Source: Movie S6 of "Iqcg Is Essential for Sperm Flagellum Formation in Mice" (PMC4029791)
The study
The authors made Iqcg knockout mice with a "knockout first" cassette, inserted after the fifth exon to cut the transcript short. They examined sperm development and also other tissues, including two with motile cilia, the trachea and the oviduct.

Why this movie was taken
Sperm flagella and motile cilia both contain an axoneme, so the authors also examined live cilia outside the testis. This file shows oviduct from an Iqcg knockout mouse. The tissue was isolated in DMEM preheated to 37°C, cut into small pieces and viewed on an inverted phase contrast microscope with a colour digital camera. There is no fluorescent marker; colours are those of transmitted light. It is a single panel with no labels, clock or scale bar; wild-type oviduct is in a separate movie. Frame interval, duration, magnification and scale are not stated. The file has 1198 frames, of which about 398 are distinct, so many are repeats.

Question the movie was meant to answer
What movement, if any, do the cilia of oviduct tissue show when Iqcg is disrupted?

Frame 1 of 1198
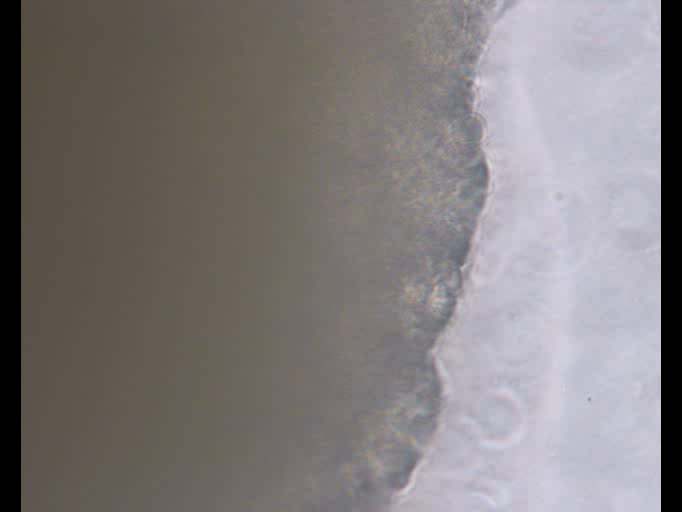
The oviduct lining is a folded epithelium of multiciliated and secretory cells. Each multiciliated cell carries many motile cilia, built on a 9+2 axoneme in which dynein arms, powered by ATP, slide neighbouring microtubule doublets. Links between doublets and dynein regulation turn that sliding into bending, and coordinated beating moves fluid and helps carry the egg-cumulus complex. IQCG has a calmodulin-binding IQ motif, and its algal counterpart, DRC9, belongs to the nexin-dynein regulatory complex that controls this bending. The knockout therefore asks whether oviduct cilia need IQCG to beat, or whether they can manage without it, unlike a possibly more demanding sperm flagellum.

Here the cut fragment is too thick to pass much light, so only its thin margin shows cell-scale texture. The margin bulges in shallow lobes, probably epithelial folds or groups of cell apices, and one small rounded cell or bleb protrudes from it, perhaps as a result of dissection. Ring-shaped, defocused bodies lie in the medium beside it, probably shed cells or vesicles, along with a small dark particle that could later report flow. Individual cilia cannot be resolved along the bright border, which may be partly phase halo, and one still frame cannot show whether any are beating.

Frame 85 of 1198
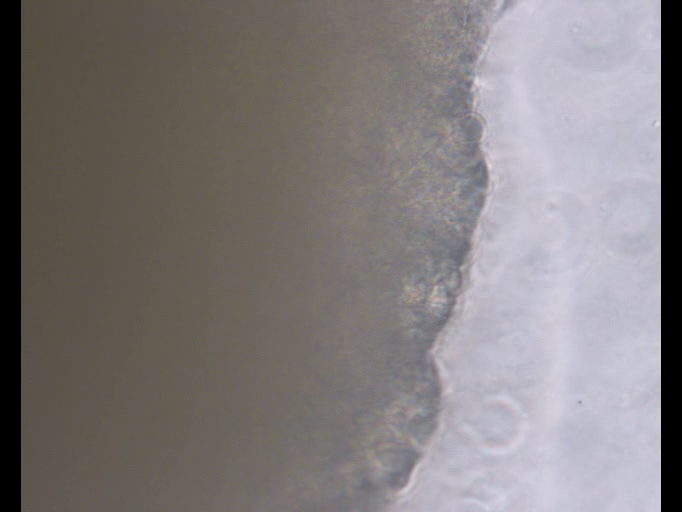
Cilia of the knockout epithelium are beating. Between the upper lobe and the notch, the grainy fringe on the apical border flickers from frame to frame, in a thin layer just outside the cell surface, with a dominant rhythm repeating about every five frames. Bare stretches of border with equally sharp contrast stay quiet, so stage shake or compression cannot explain it. Dynein-driven bending of many cilia would change the light in exactly this layer. A single cilium's stroke is not resolved, and beats faster than the sampling could masquerade as this rhythm, so the true rate and waveform are unknown.

The medium beside the tissue creeps much more slowly. The small dark particle drifts toward the epithelium, a second speck nearer the margin moves tissueward and along the edge, and the large ring-shaped body slides a little down the margin. The lobes and protruding round cell keep their shape. The beating could help draw fluid in this way, but convection or settling after mounting could too.

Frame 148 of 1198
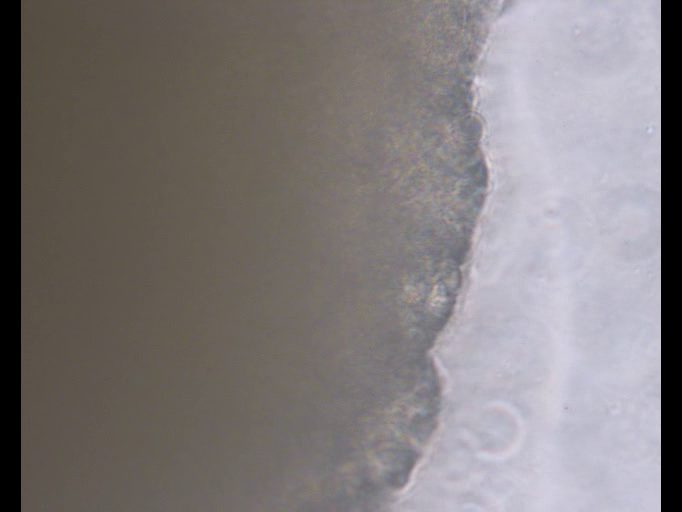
The knockout cilia keep beating at the same rhythm. The flicker occupies separate stretches of border, strongest from the upper lobe to the notch and weaker on the upper margin, with quiet gaps between. Multiciliated cells share the oviduct lining with secretory cells, so a patchy pattern is expected, although some cilia may simply lie out of focus.

The medium keeps creeping slowly. The dark particle moves further toward the epithelium with a growing component along it, and a neighbouring pale speck that has come into view keeps pace, which argues for bulk drift rather than independent Brownian wandering. The dark particle also becomes fainter, probably because it is leaving the focal plane. The large ring-shaped body slides down the margin by a similar amount, so the drift reaches closer to the tissue as well.

These tracers are well outside the ciliary layer, and nothing is swept quickly along the margin. The beating is therefore seen directly, while its share in this weak circulation, compared with convection or settling, is not.

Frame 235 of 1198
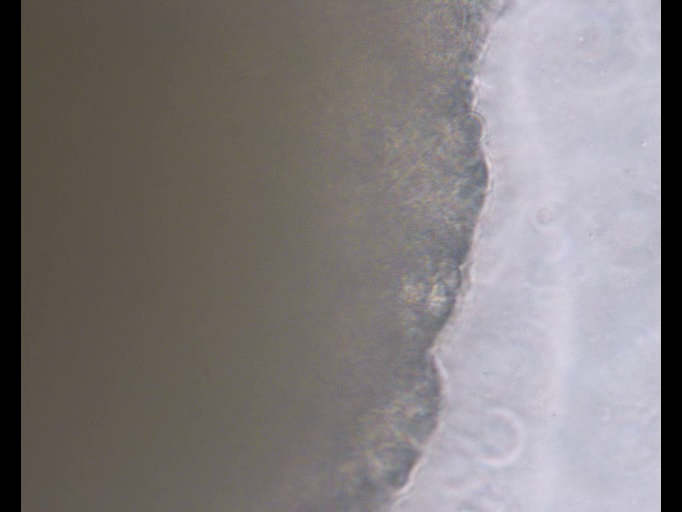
Slow, steady circulation continues beside the knockout epithelium, and it now shows a direction that varies with place. A bright speck far from the upper margin travels mainly along the tissue, while the dark particle farther down the margin moves more toward the epithelium than along it. The pale speck near the dark particle again keeps roughly the same course, and the large ring-shaped body slides more slowly down the edge. This curved, gradual drift fits recirculating fluid better than diffusion of separate particles.

The cilia on this edge beat throughout, so they could help drive such a loop, but thermal convection in the warmed dish could too; the drift shows no pulses at the beat rhythm, nor would distant fluid be expected to. A small rounded body off the margin sharpens while shifting tissueward, probably rising or sinking through focus, so the flow may have a vertical component.

The epithelial outline keeps its shape while its fringe flickers as strongly as before. Axonemes lacking IQCG can therefore sustain beating, though the form of the stroke is below the resolution here.

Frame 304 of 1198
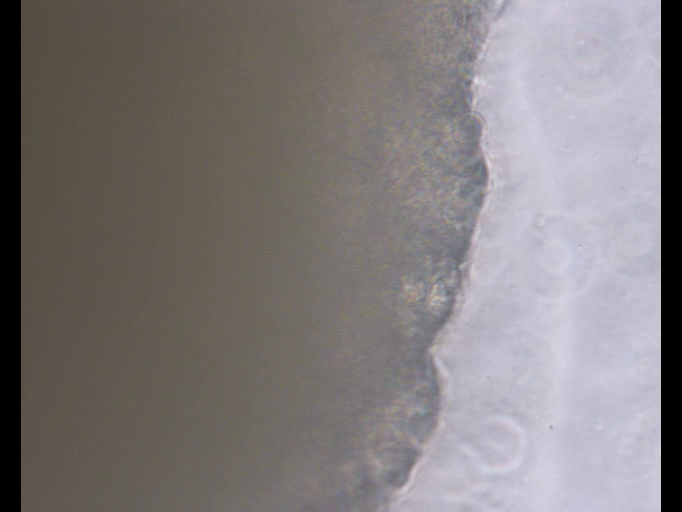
Fluid beside the knockout epithelium still circulates slowly, now mostly along the margin. The dark particle, which had been heading toward the tissue, turns to run nearly parallel to it and then almost stalls. The pale speck beside it shows a similar shift, while another speck higher along the margin keeps moving both along and toward the epithelium. The earlier note tied drift direction to place, but this turn shows that it also changes with time.

Bodies nearer the tissue, the small rounded one and the large ring, advance about half as far as the specks farther out. Flow driven by cilia should be fastest close to their tips, so the beating on this edge is probably not the main driver of the current these tracers report. The two near bodies could instead lie at another depth.

The apical fringe keeps its rhythm and strength through the turn, so the change in drift does not follow a visible change in beating.

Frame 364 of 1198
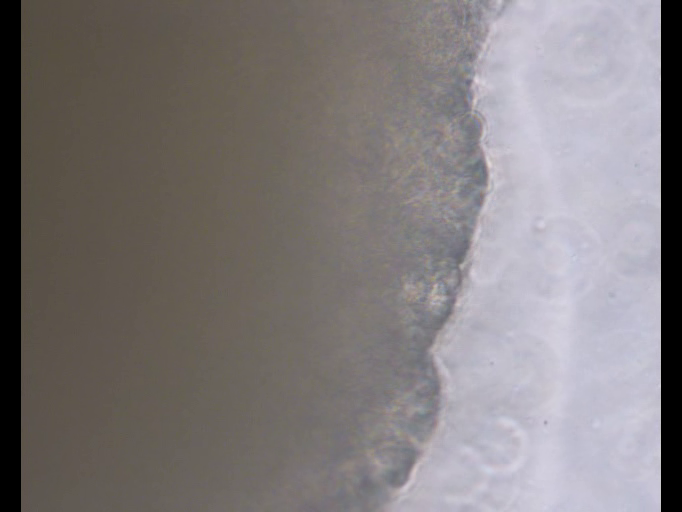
Fluid beside the knockout epithelium is being sheared or recirculated, because tracers travel opposite ways along the tissue. A dark speck close to the notch between two lobes runs steadily upward along the margin, while a bright speck farther up and farther out moves down and slightly toward the tissue. The original dark particle, farther from the notch, creeps only a little inward and upward.

Here the tracer nearer the epithelium covers more ground than the dark particle, and the border beside it carries beating cilia. Local ciliary pumping could therefore produce this upward run, but so could a convection loop, especially if the specks lie at different depths. The large ring stays nearly in place while its outline breaks up and rings elsewhere broaden, probably as bodies shift through focus.

The flicker at the notch and above it is no stronger than before, so nothing in the beating itself marks the start of this flow. Cilia without IQCG beat; that they push this speck remains a guess.

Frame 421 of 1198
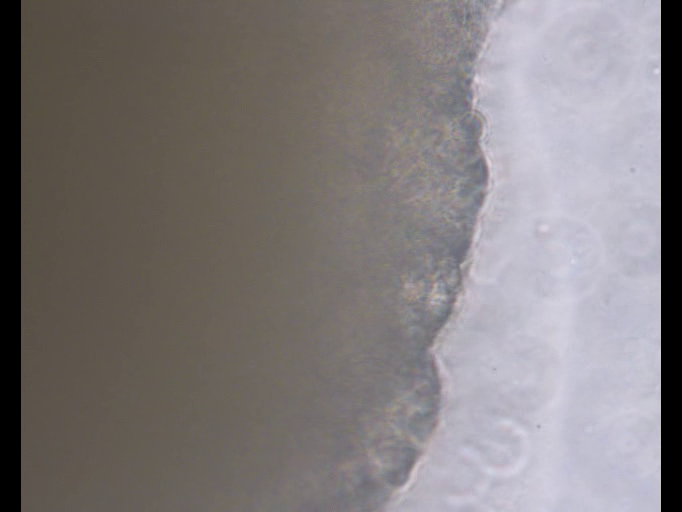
The fluid beside the knockout epithelium slows and changes course, so the transport along the notch did not last. The dark speck there, earlier climbing the margin, edges back down and slightly away from the tissue before nearly stalling. The original dark particle farther out again creeps toward the epithelium and slightly down. A far speck near the upper lobe also drifts down and inward, while the small rounded body shifts a little down and outward.

This weakens the case that local pumping carried the notch speck. In multiciliated epithelia, basal body orientation sets the stroke direction, so beating cilia should push nearby fluid a consistent way. Here the fringe keeps flickering at the same rhythm while the flow reverses, which fits shifting convection or residual flow better. Cilia on hidden folds, or movement of the speck to another depth, could still explain it.

The two facts sit together without conflict: dynein-driven beating continues without IQCG, but its effect does not dominate the fluid where these tracers drift.

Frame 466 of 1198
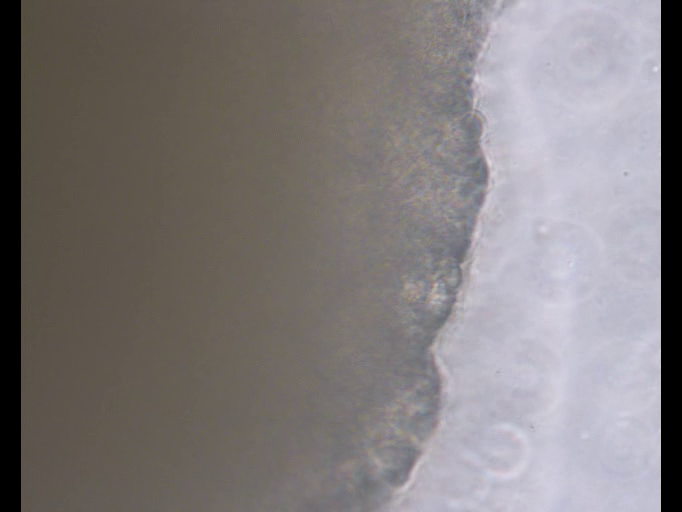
The fluid beside the knockout epithelium has almost stopped circulating, leaving only a weak drift that differs from place to place. The original dark particle creeps toward the tissue and then stalls, while the speck near the notch first hesitates and then edges slightly outward. The far speck by the upper lobe continues inward and down. Fluid cannot pile up between tracers that approach each other, so they probably lie at different depths or in a flow with a vertical part. A pale speck sharpening out in the medium, and a large ring whose inner arc fades, also fit bodies passing through focus.

The cilia have not stopped with the fluid: the fringe between the upper lobe and the notch flickers as strongly as before. Fading drift beside continued beating means that the current seen at these distances was not simply the output of this edge. Settling or convection fits it better, while flow raised by the cilia may stay close to their tips, where no tracer lies.

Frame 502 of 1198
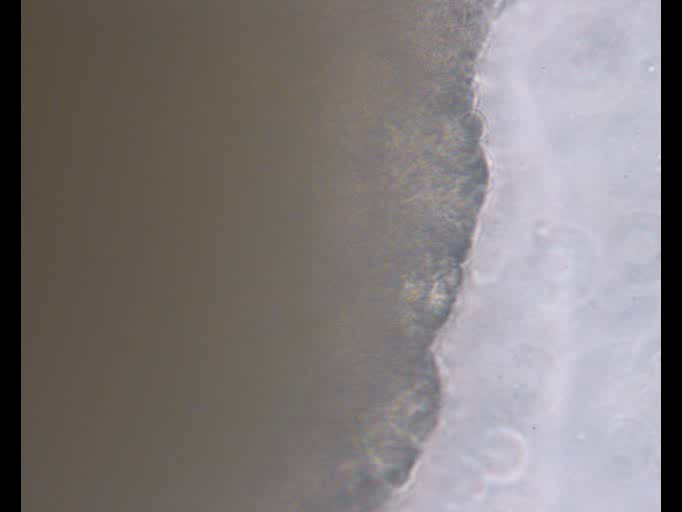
The fluid beside the knockout epithelium is nearly at rest, as in the last interval. The original dark particle, now off the lower lobe, and the dark speck out from the upper lobe hardly move. The speck near the notch edges outward and down, while a bright speck high along the margin and a pale one in the lower medium creep a little toward the tissue. The slow circulation seen earlier has not resumed, which fits residual flow or convection dying away.

The cilia keep beating in this still medium, with the same flicker along the border above the notch. In wild-type mouse oviduct, cilia have been measured at about 12 beats per second, with beads within 10 micrometres of them moving about 60 micrometres per second (PMC13246696). No tracer lies close enough here to test whether knockout cilia match that. The fringe looks smoother at the end, but that is a compressed frame, not a loss of beating.

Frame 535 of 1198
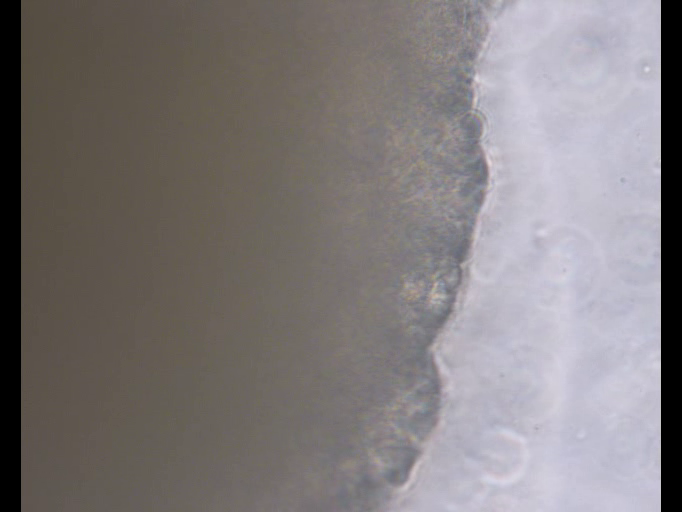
The fluid beside the knockout epithelium stays almost at rest while its cilia go on beating. The original dark particle off the lower lobe and the speck near the notch nearly hold their places, while the bright speck high along the margin creeps slightly tissueward. The protruding round cell shows a more complete outline without changing place, which better compression or a slight focus change explains more simply than swelling.

The fringe between the upper lobe and the notch keeps its flicker, and weaker flicker persists on the upper margin beside the protruding cell. The quiet medium therefore cannot be read as ciliary paralysis. Either the beating moves only the fluid close to the tips, or the patches of cilia seen here are too few or too poorly aligned to drive a current at the tracers. Dissection damage or cooling could also reduce pumping independently of IQCG, so a weak current alone does not measure what the gene contributes.

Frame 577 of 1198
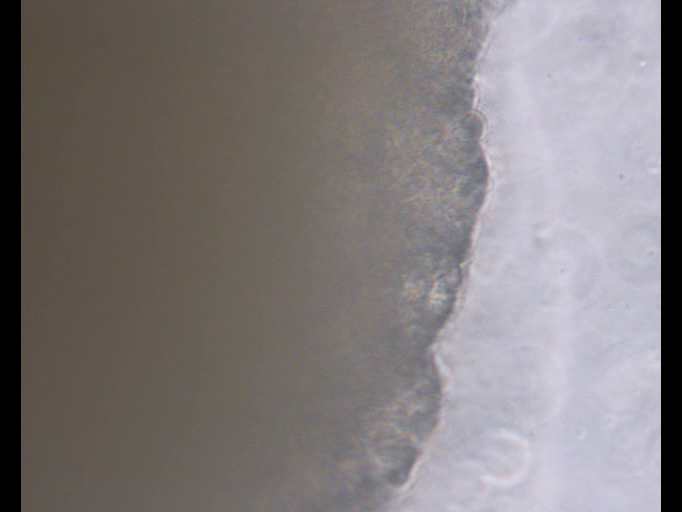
The medium beside the knockout epithelium still makes only a faint drift, now differing between levels of the margin. The bright speck high along the margin, which had been moving tissueward, edges up and tissueward, and the dark speck beside the upper lobe creeps the same way. The original dark particle off the lower lobe instead moves a little tissueward and down as it fades. Small dark specks become visible farther out, probably suspended particles passing through focus, although compression may alter such faint specks.

Weak, changing flow with a vertical part fits residual convection more easily than steady pumping by cilia, whose stroke direction is normally set by basal body orientation. The beating itself continues: the fringe above the notch still changes from frame to frame while bare border nearby stays quiet. The epithelium keeps its shape, so the tissue's only visible activity is in its ciliary layer, and the slow drift beyond it appears to follow something else.

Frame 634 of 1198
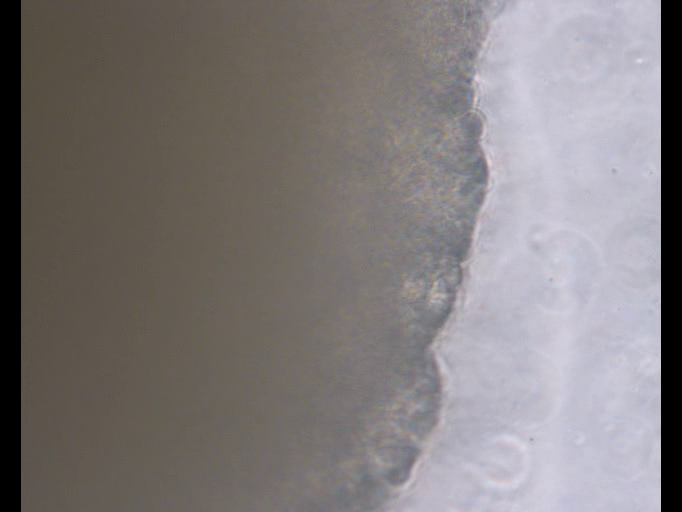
The fluid beside the knockout epithelium keeps creeping, now splitting along the margin. The bright speck and a dark speck, both out from the upper lobe, continue tissueward and slightly up. A small dark speck off the stretch between the lobes instead goes steadily tissueward and down, and the original dark particle beside the large ring sharpens as it moves down the margin. Fluid nearing a wall has to turn aside, so these paths could belong to one weak inflow, if the specks share a depth.

That persistence makes random wandering less likely. Beating cilia can draw fluid in, and those along this border are still active, with the flicker above the notch unchanged in strength. Convection could produce the same inflow, however, and no speck is carried quickly along the border. The sharpening of the original particle again suggests movement in depth. Beating without IQCG is thus sustained, but the link from these cilia to this inflow is only a possibility.

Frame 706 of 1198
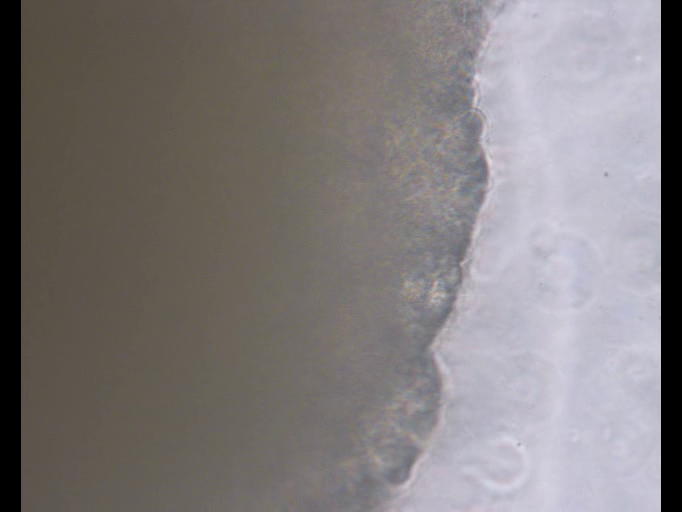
The medium beside the knockout epithelium now drifts toward the tissue more uniformly. The dark speck out from the upper lobe, the one off the stretch between the lobes and the original dark particle beside the lower large ring all move tissueward and slightly down by similar amounts, while the bright speck high along the margin barely shifts. The upper-lobe speck had been heading slightly up, so the splitting inflow I described last time was not a stable pattern.

Nearly parallel paths over a distance spanning both lobes suggest one broad, weak current, with its return flow probably at another depth. Convection explains this readily. The cilia of this edge and of hidden folds could also draw fluid in, but the fringe flickers at the same rhythm as when the medium was nearly still, so a change in visible beating did not start the current.

No tracer reaches the cilia's own layer. The beating of axonemes lacking IQCG is clear in that layer, while the flow they produce there is not measured.

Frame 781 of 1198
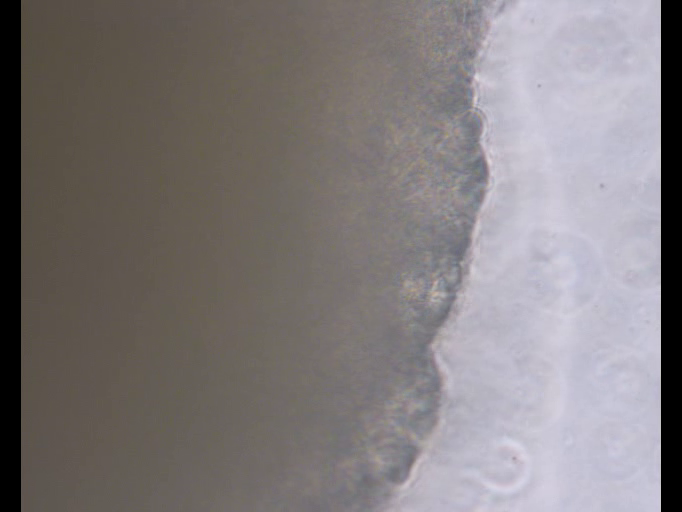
The current beside the knockout epithelium has turned to run mainly downward along the margin, with only a small tissueward part. The dark speck out from the upper lobe, the original dark particle beside the lower large ring and a dark speck now visible near the protruding cell all take this course, the original particle going farthest. The speck between the lobes almost holds its place and fades, so the single broad current I proposed last time does not hold at every depth.

The original particle crosses the ring's outline without deflecting while the ring moves only a little, so the two probably lie at different depths.

Flow along the surface is what aligned cilia could produce, and cilia on this border are beating. But the beating has kept one rhythm through every change of current, so the repeated turns still fit convection or residual flow better. The flicker above the notch stays several times stronger than that of the bare border, with no pause.

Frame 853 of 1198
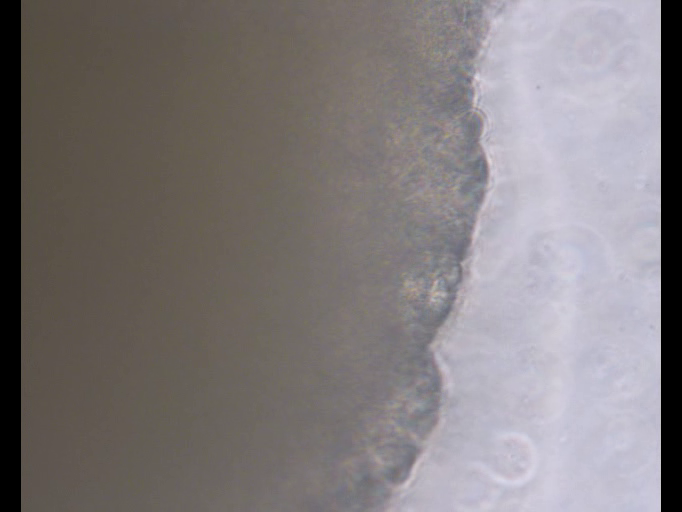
The downward current along the knockout epithelium has nearly died away. The dark speck near the protruding cell creeps only slightly, and the original dark particle over the lower large ring stays almost in place, then fades late in the interval. The dark speck out from the upper lobe also fades with little sideways travel. The drift stops while the cilia keep beating at unchanged strength, which fits residual flow or convection better than steady ciliary pumping as its source.

The rings in the medium broaden and gain fuller outlines over the same period. A small focus change could explain both that and the fading specks, so my earlier use of fading as a sign of vertical flow was less secure than I suggested. The speck near the protruding cell stays distinct, however, so particle movement in depth remains possible.

The flicker above the notch does not weaken with them. Beating in axonemes lacking IQCG is therefore sustained, not a brief remnant of activity after dissection.

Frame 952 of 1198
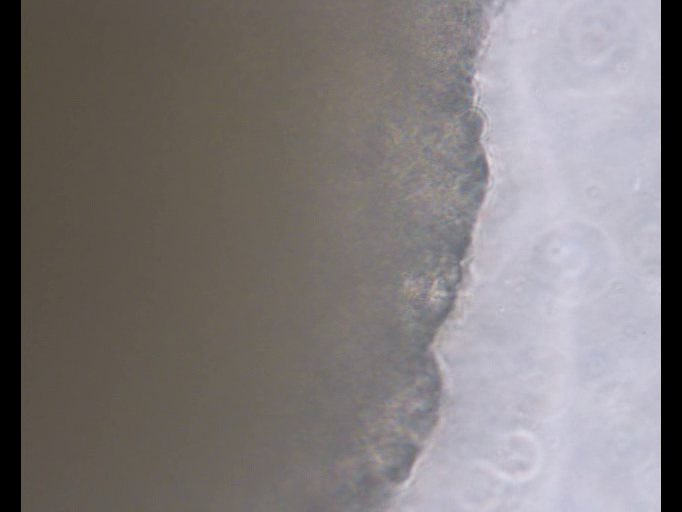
The medium beside the knockout epithelium makes only a weak drift whose direction differs between bodies. The large ring facing the lower lobe and a dark dot beside the stretch between lobes creep slightly away from the tissue, while small pale bodies off the same stretch creep tissueward and down. Opposite courses side by side suggest flow at different depths, which fits convection or residual flow better than cilia pumping in one fixed direction.

The dark speck near the protruding cell scarcely travels before fading, while the dot tightens gradually and other pale bodies and concentric rings become clearer. A slow focus change, vertical particle movement or both could explain this.

Late in the interval the grainy fringe just above the notch looks broader and clearer, as the ciliary layer comes into better focus. It keeps the same frame-to-frame rhythm as before. Beside the rounded cell on that stretch, a short projecting line, probably a cilium or a tuft, changes length and angle between frames, so here bending can be glimpsed, though a full stroke cannot be followed.

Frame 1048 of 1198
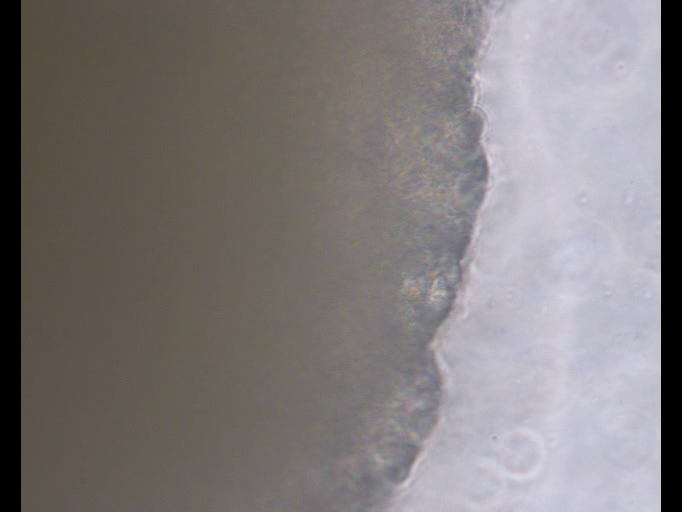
Weak drift continues beside the knockout epithelium without a common pace. Small pale bodies farther out creep tissueward and slightly down, while the dark dot in the medium beside the notch fades with little clear travel. A newly visible dark speck near the lower ring edges slightly toward the tissue. Uneven creep fits residual flow or convection at several depths, and no particle is swept quickly along the border.

The protruding cell loses part of its inner outline while the concentric body opposite the notch loses its sharp centre. Because one is attached and the other is in the medium, a slow focus change explains both more simply than swelling or settling. The fringe above the notch also looks smoother and narrower in single frames, probably for the same reason, but it does not stop moving.

The line beside the rounded cell above the notch continues to change length and angle from frame to frame, and the fringe around it keeps its rhythm. The epithelium's shape is otherwise steady, so cilia lacking IQCG remain the one part of the tissue visibly at work.

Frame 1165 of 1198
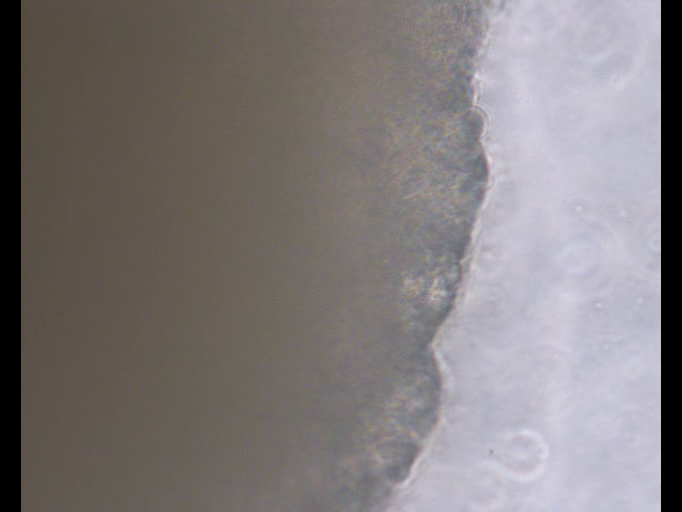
The fluid beside the knockout epithelium now shares a slow course, downward along the margin and slightly tissueward. Pale bodies opposite both the upper lobe and the notch creep this way together, so the uneven drift of the last interval becomes more coherent. The dark speck by the lower ring first edges tissueward, then goes down and slightly back out, while the ring hardly moves, so a local difference in flow or depth remains.

Aligned cilia could push fluid along the surface, and the cilia above the notch are still beating. But this downward course has come and gone before with no change in their flicker, which still fits convection or residual flow better. The protruding cell regains its inner outline without a change of shape, which supports focus change over swelling.

A small pale body becomes visible just off the margin above the notch, too late to follow as a tracer near the cilia. What remains unknown about these axonemes is therefore not whether they beat without IQCG, but how well: their true rate, waveform and pumping at the tips.

